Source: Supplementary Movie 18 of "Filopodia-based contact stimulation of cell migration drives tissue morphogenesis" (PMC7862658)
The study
The authors culture Drosophila pupal testes outside the animal and film the nascent muscle cells (myotubes) that move from the base of the testis over its surface during development. They use RNAi, inhibitors and laser ablation to test what controls this movement.

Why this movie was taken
It compares a control with a knockdown of the Rho-family GTPase Cdc42. Left panel (WT): wild-type testis. Right panel (cdc42 RNAi): cdc42 RNAi in the myotubes. The single grey channel is most likely LifeAct-EGFP, an F-actin marker driven by mef2-Gal4 in the myotubes, as in the matching figure; the text cites this movie number for an adhesion reporter instead, so the marker is inferred from the labels and the view. Testes were taken at 33 h after puparium formation. Spinning disc z-stacks were taken every 5 min; the printed clock runs from 0 to 420 min. The scale bars are probably 50 µm (the value in the matching figure).

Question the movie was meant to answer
Does reducing Cdc42 in myotubes change their shape, their arrangement or their movement over the testis, and if so how?

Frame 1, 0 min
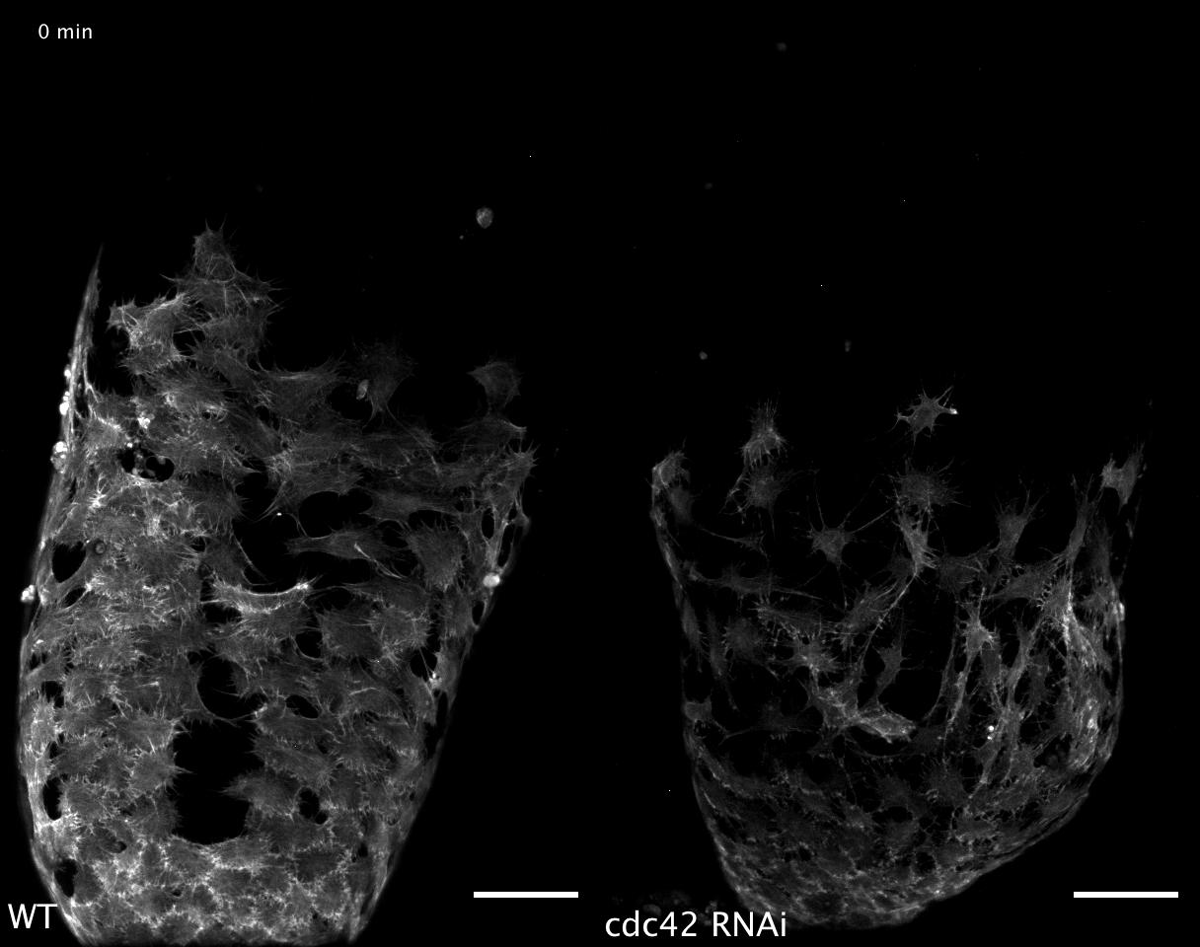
The developing fly testis is acquiring its muscle coat: nascent myotubes, small multinucleate cells that come from the genital disc, crawl as a group from the testis base toward its tip, where they will later form the muscle sheath. In other work, this movement depends on the FGF receptor Heartless and on myosin II, and N-cadherin between neighbours is needed for a sheath without holes (PMC5769643). Cdc42 normally promotes actin polymerisation and filopodia, so its knockdown asks whether this machinery shapes the cells, holds them together or moves them.

Migration is already under way in both testes. Wild-type myotubes form a nearly continuous sheet of broad, flattened cells whose short F-actin spikes interdigitate at their borders. They cover about three quarters of the mid-testis; an elongated gap near the base, a slit farther up and smaller holes interrupt the sheet, and its uneven front faces bare testis.

The cdc42 RNAi myotubes are crowded near the base but scattered farther out, where they cover about half of the surface and many are small and star-shaped or spindle-like. Long thin strands link some cells across large gaps, and a few leading cells look detached. They still bear many spikes, so protrusion is not abolished, perhaps because knockdown is partial or other actin regulators contribute.

The difference at time zero means the RNAi probably acted before explantation. Poor cohesion, weak retraction or fewer cells could each explain it; one frame cannot tell us about speed.

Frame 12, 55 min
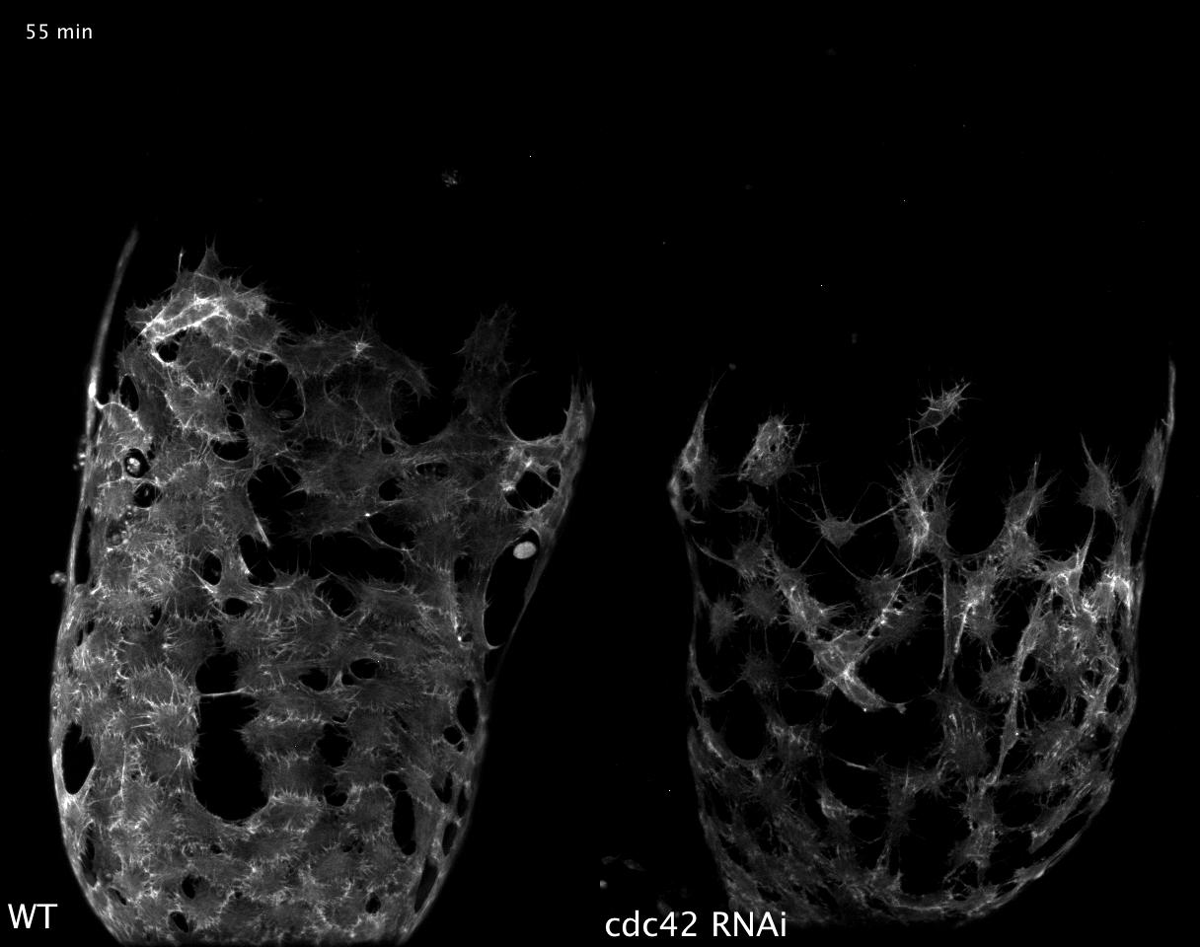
The wild-type myotubes reshape their sheet while keeping it connected, which is how a cohesive group can spread without tearing. Between two gaps, a curved cell border thins into a taut F-actin strand that still holds at 55 min, while the nearby gaps narrow or round up, probably through edge contraction together with protrusion from the flanking cells. The group that leads draws back about 10 µm as its cells compact and gain F-actin, whereas the middle and the opposite flank move forward by roughly 15–25 µm. Basal cells shift tipward by about 13 µm as well, so part of this early gain may be movement of the whole testis.

The cdc42 RNAi myotubes lose connections instead. A long strand arching around a central gap thins and breaks by about 45 min, so the gap enlarges. The crowded base opens into a net of cells and holes, helped by the testis base broadening in view as it does in wild type. The lone leader keeps spiking but stays in place, although the front on one flank gains some 13 µm. Too few replacement contacts, or tension exceeding adhesion, could explain the lost links; thinning supply from the base is also possible. Protrusion alone therefore appears insufficient for the isolated leader to advance.

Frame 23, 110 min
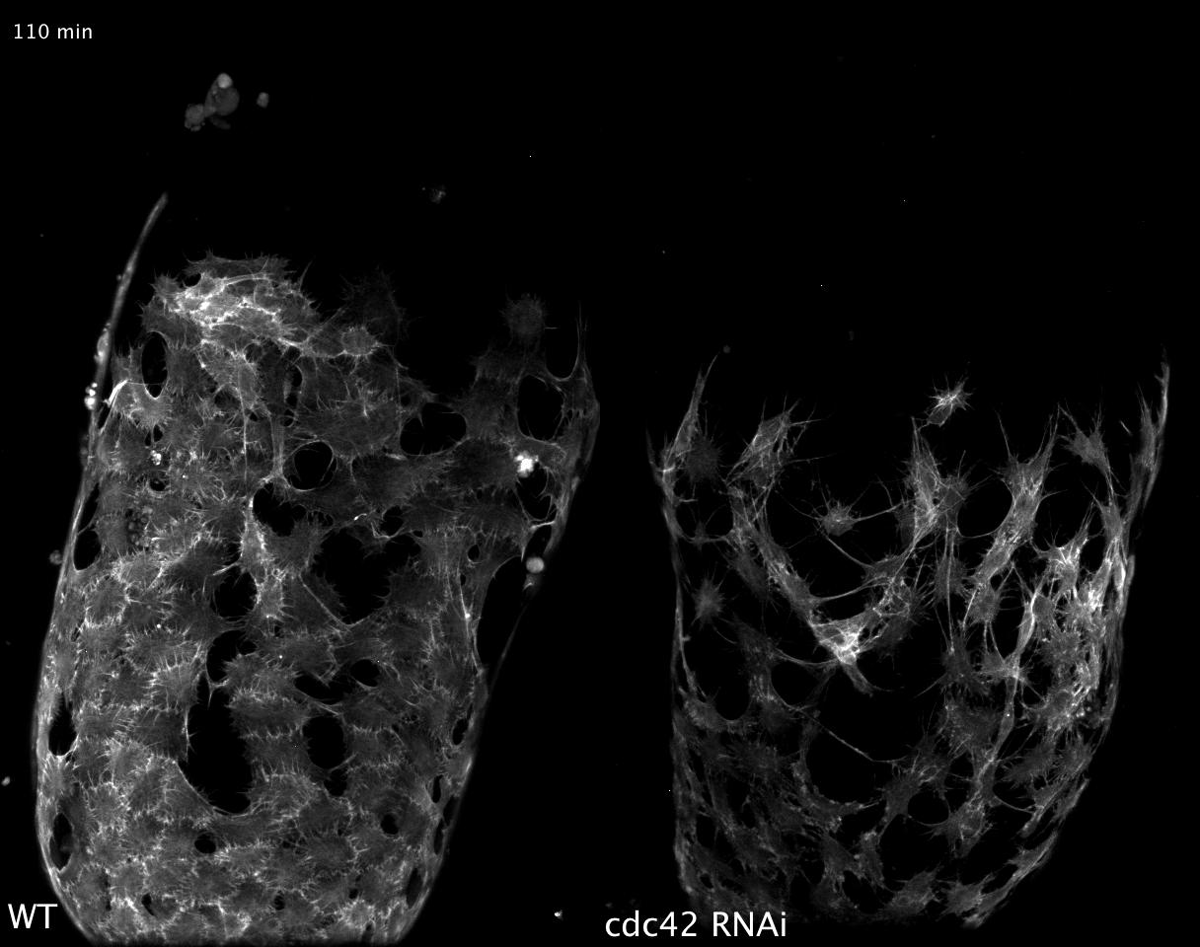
The wild-type myotubes rearrange their contacts without letting go, so the sheet stays continuous. The taut strand between two gaps does not fail: from about 70 min it turns into a three-armed process with a free spike, one end slips to a new anchor at about 95 min, and at 110 min it still joins the cells on both sides. Nearer the tip, flanking cells fill most of one gap by about 100 min, and cells from both sides reshape the transverse slit into rounder openings with smooth, concave rims. Such rims suggest tension along cell edges, probably actomyosin, working with protrusion. On one flank, a cell gains F-actin, contracts to a bright ring by 80–85 min and then becomes a compact bright body, probably a cell in distress or dying; the sheet around it holds. The F-actin-rich leading group broadens without advancing, while a dim cell in the middle of the front spreads forward by about 10 µm.

The cdc42 RNAi myotubes are drawn into chains. Cells converge on an F-actin-rich node in a V-shaped chain and align along one flank, with arched strands spanning gaps that largely persist. The lone leader still spikes without advance, but the cells and processes of the aligned flank push about 25 µm tipward, so movement persists where cells are linked in strands. Contraction also appears to persist, while contact replacement or release is probably impaired; the movie cannot yet separate these.

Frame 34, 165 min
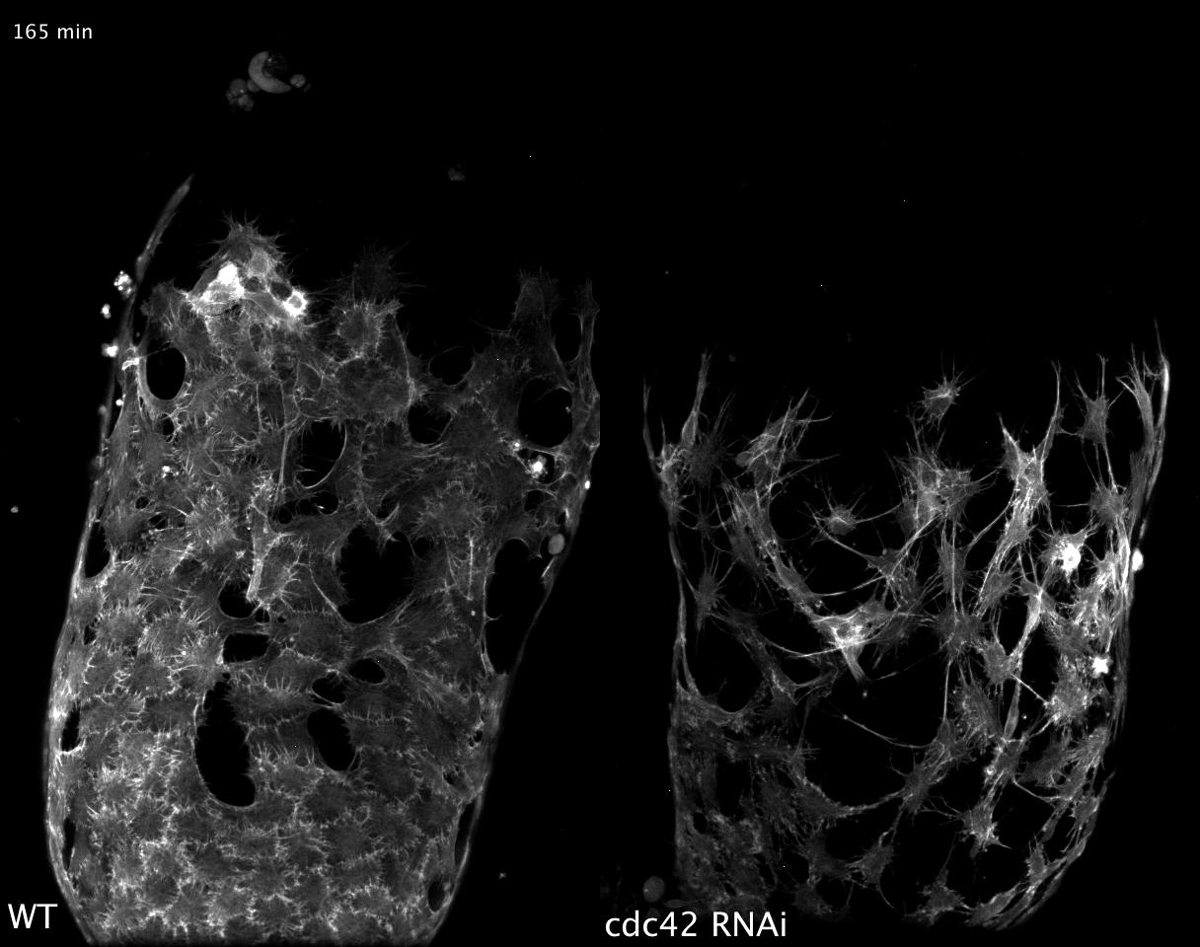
The wild-type myotubes now close holes in the sheet selectively. Near the base, cells pack closer together and most small gaps disappear. The strand that has crossed the elongated gap shortens and thickens from about 115 min, and by about 155 min cells on both sides meet along it and split the gap in two, so a thin surviving contact becomes the place where the sheet closes. Openings nearer the front instead widen or merge behind smooth, taut rims, as if protrusion wins where supply is dense and edge tension wins where cells are stretched. The F-actin-rich leading group draws into a narrow wedge, and it and the middle of the front gain about 15–20 µm. From about 130 min some of its cells become very bright and rounded, as the flank cell did before them, probably through strong contraction or stress.

The cdc42 RNAi myotubes thin further. The crowded flank separates into chains with open gaps, and the V-shaped chain and its node barely move. The lone leader stays put, though cells along one flank move some 12–15 µm tipward, nearly as far as the wild-type front. Two flank cells brighten and round up from about 145 min and a third brightens by 165 min; similar rounding in wild type means this is not specific to Cdc42 loss. The persisting gaps support poor contact replacement, although lower cell number still could contribute.

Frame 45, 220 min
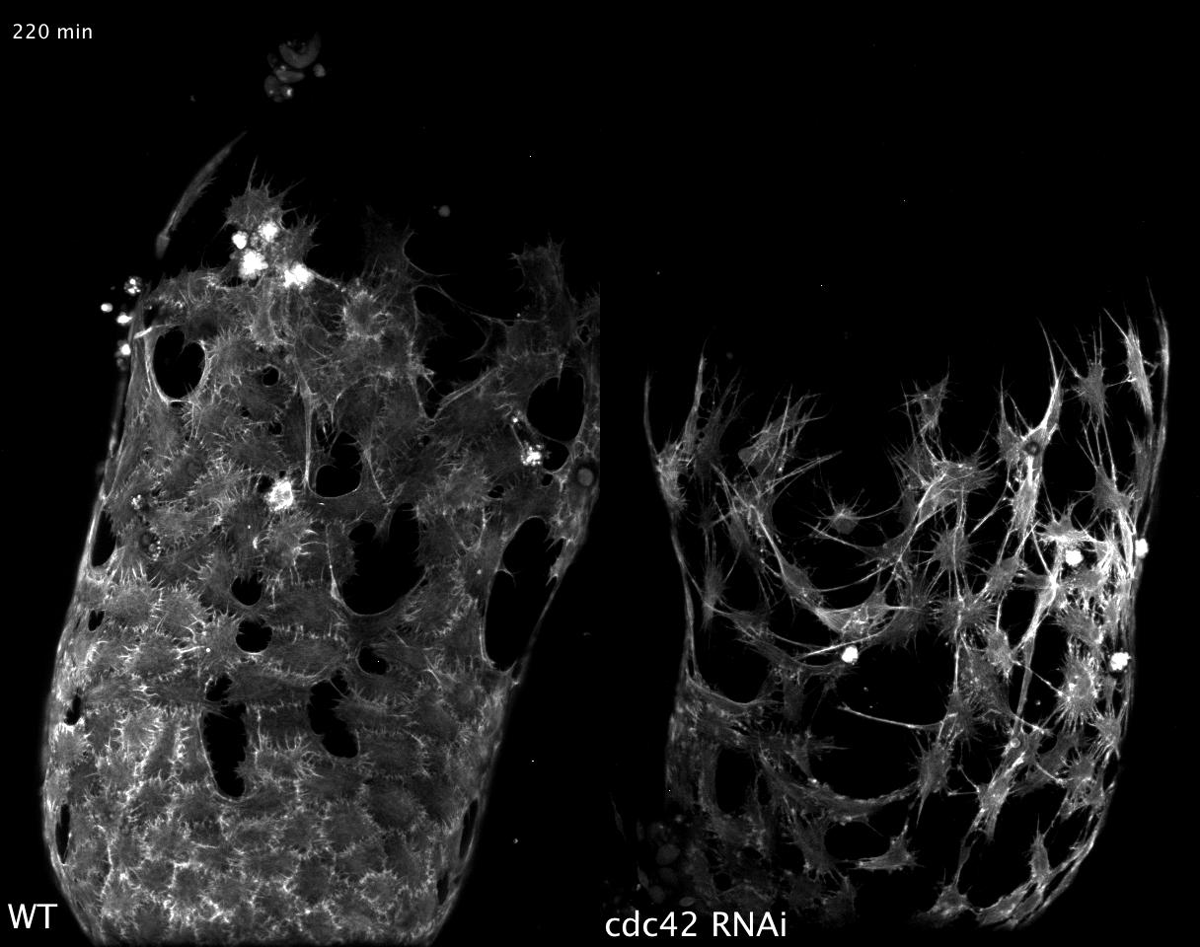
The wild-type myotubes keep sealing gaps where neighbours are dense. Near the base, the elongated gap narrows as spiky edges push inward, and mid-sheet a cell spreads across the upper part of another gap, leaving a smaller, smooth-rimmed opening. At the front, thin bridges fail and enclosed openings become a bay spanned by fine strands, consistent with stretched cells losing contact. The leading spiky cell advances by about 18 µm, several times farther than the sheet behind it, while the very bright cells behind it condense into separate spheres by 210–220 min. This favours stress or death, with probable extrusion, over ordinary contraction; another cell brightens and rounds within the sheet, which stays closed around it.

The cdc42 RNAi myotubes retain the same arched chains and large gaps, covering about half of the central testis as they did at the start. A cell rounds up at the V-chain node by about 185 min, yet the chain persists. Cells on one flank stretch tipward as aligned strands, their bodies moving about 14 µm and their leading processes about 20 µm, which matches the wild-type front. The lone leader links to cells behind it without advancing. Movement and contact formation therefore survive, but gap closure does not keep pace.

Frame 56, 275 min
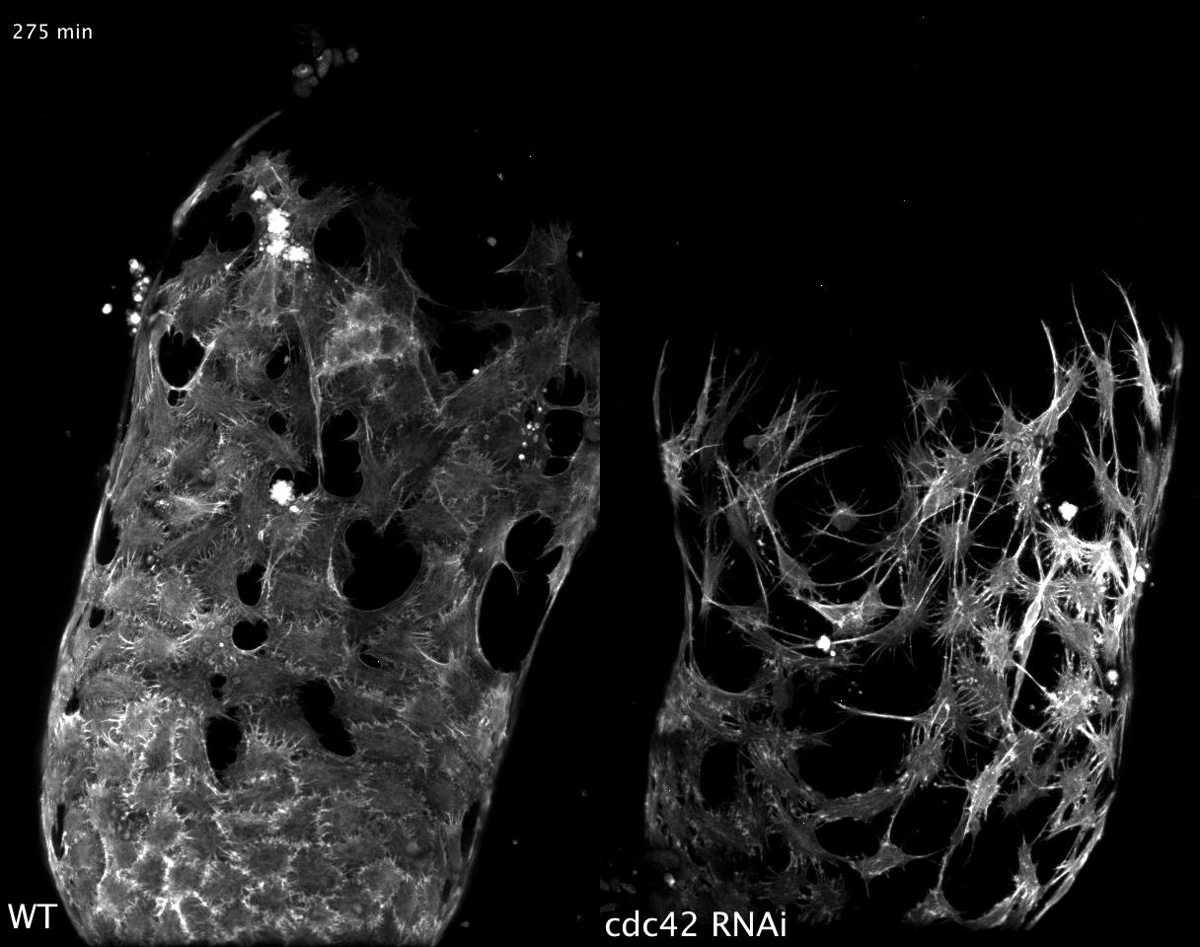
The wild-type myotubes gain ground at the front and then join neighbours there. The leading cell advances about 15 µm by 250 min and stops, while dim cells in the middle of the front spread some 10–20 µm forward; by about 265 min they link with it and turn side bays into enclosed openings. Behind them, a cluster compacts and brightens by almost half while the sheet farther back brightens by under a tenth. This could be contraction, but the front cells that later became spheres passed through the same F-actin-rich state. Pulling there may explain why nearby mid-sheet gaps open or lengthen, while the elongated gap near the base keeps shrinking between densely packed cells. On one flank, the rounded cell scatters into small fragments, strengthening the case for cell death, and thin bridges cross the openings around it.

The cdc42 RNAi myotubes hold their large central gaps and arched chains. Flank cells send processes slightly farther tipward, but their bodies now hardly move, and they draw together into brighter, F-actin-rich clumps, while the lone leader and the isolated central cell keep spiking in place. They evidently can protrude and pull on each other, but their contacts concentrate cells into strands instead of spreading them into a sheet.

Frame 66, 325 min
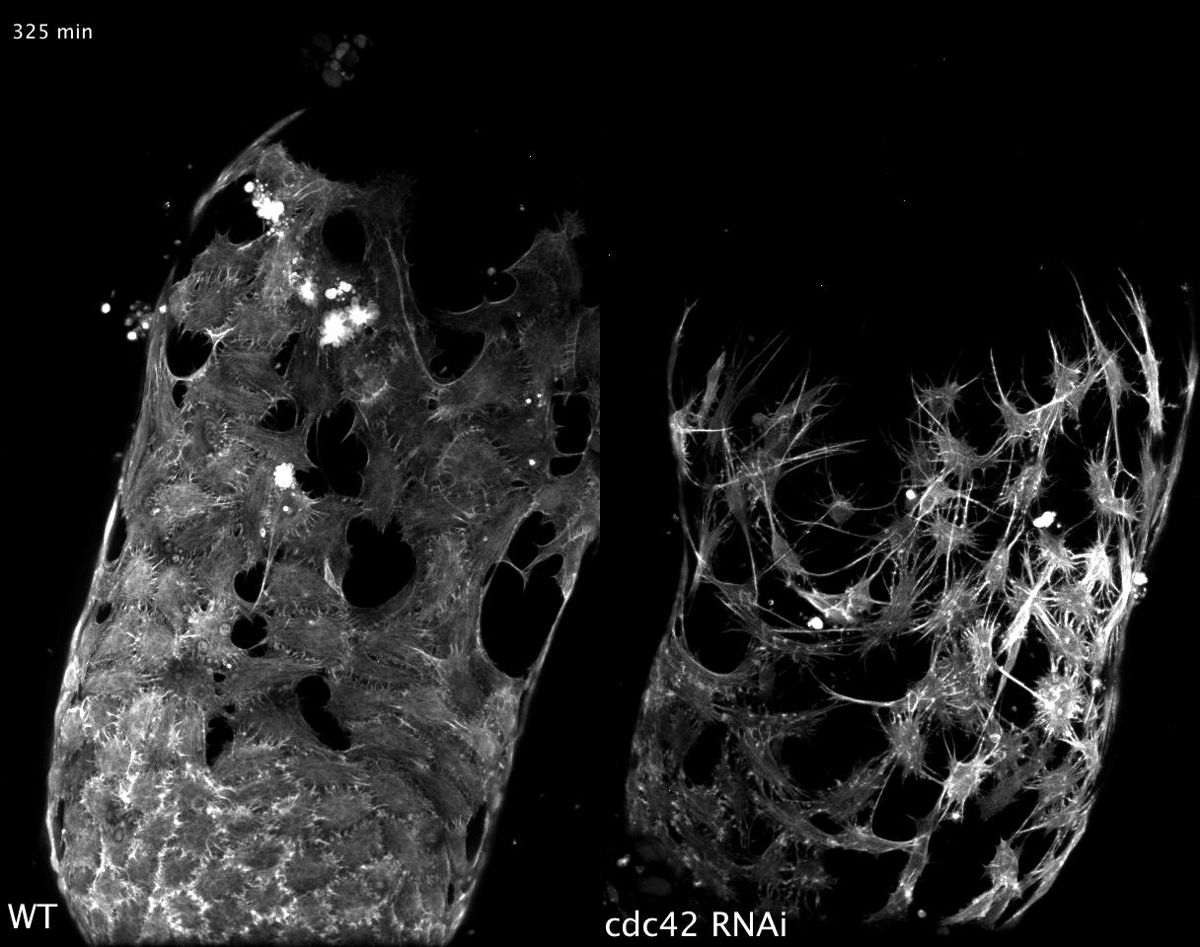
The wild-type myotubes lose more cells near the front, yet the sheet stays connected because neighbours cover the sites. In the F-actin-rich cluster one cell shrinks to a bright ring by 290 min, a second follows within 5 min, and both become blebbed, rounded bodies from 300 min, the course the earlier front cells took and probably death with extrusion. The long taut strand beside them brightens and its tipward half collapses into bright pieces at the same time; the gap it bordered widens, consistent with lost support or released tension, although a thin thread still lines its rim. The front now slows to about 5 µm in 50 min behind smooth, concave bays, while the elongated basal gap narrows further.

The cdc42 RNAi myotubes keep their arched chains, large gaps and nearly stationary lone leader, and the flank that had been advancing also stalls. There one star-shaped cell brightens and stays tethered to a neighbour by a thickening straight F-actin strand, which suggests sustained pulling. Nearby a dim, flat cell spreads into a basal gap, so spreading remains possible but local.

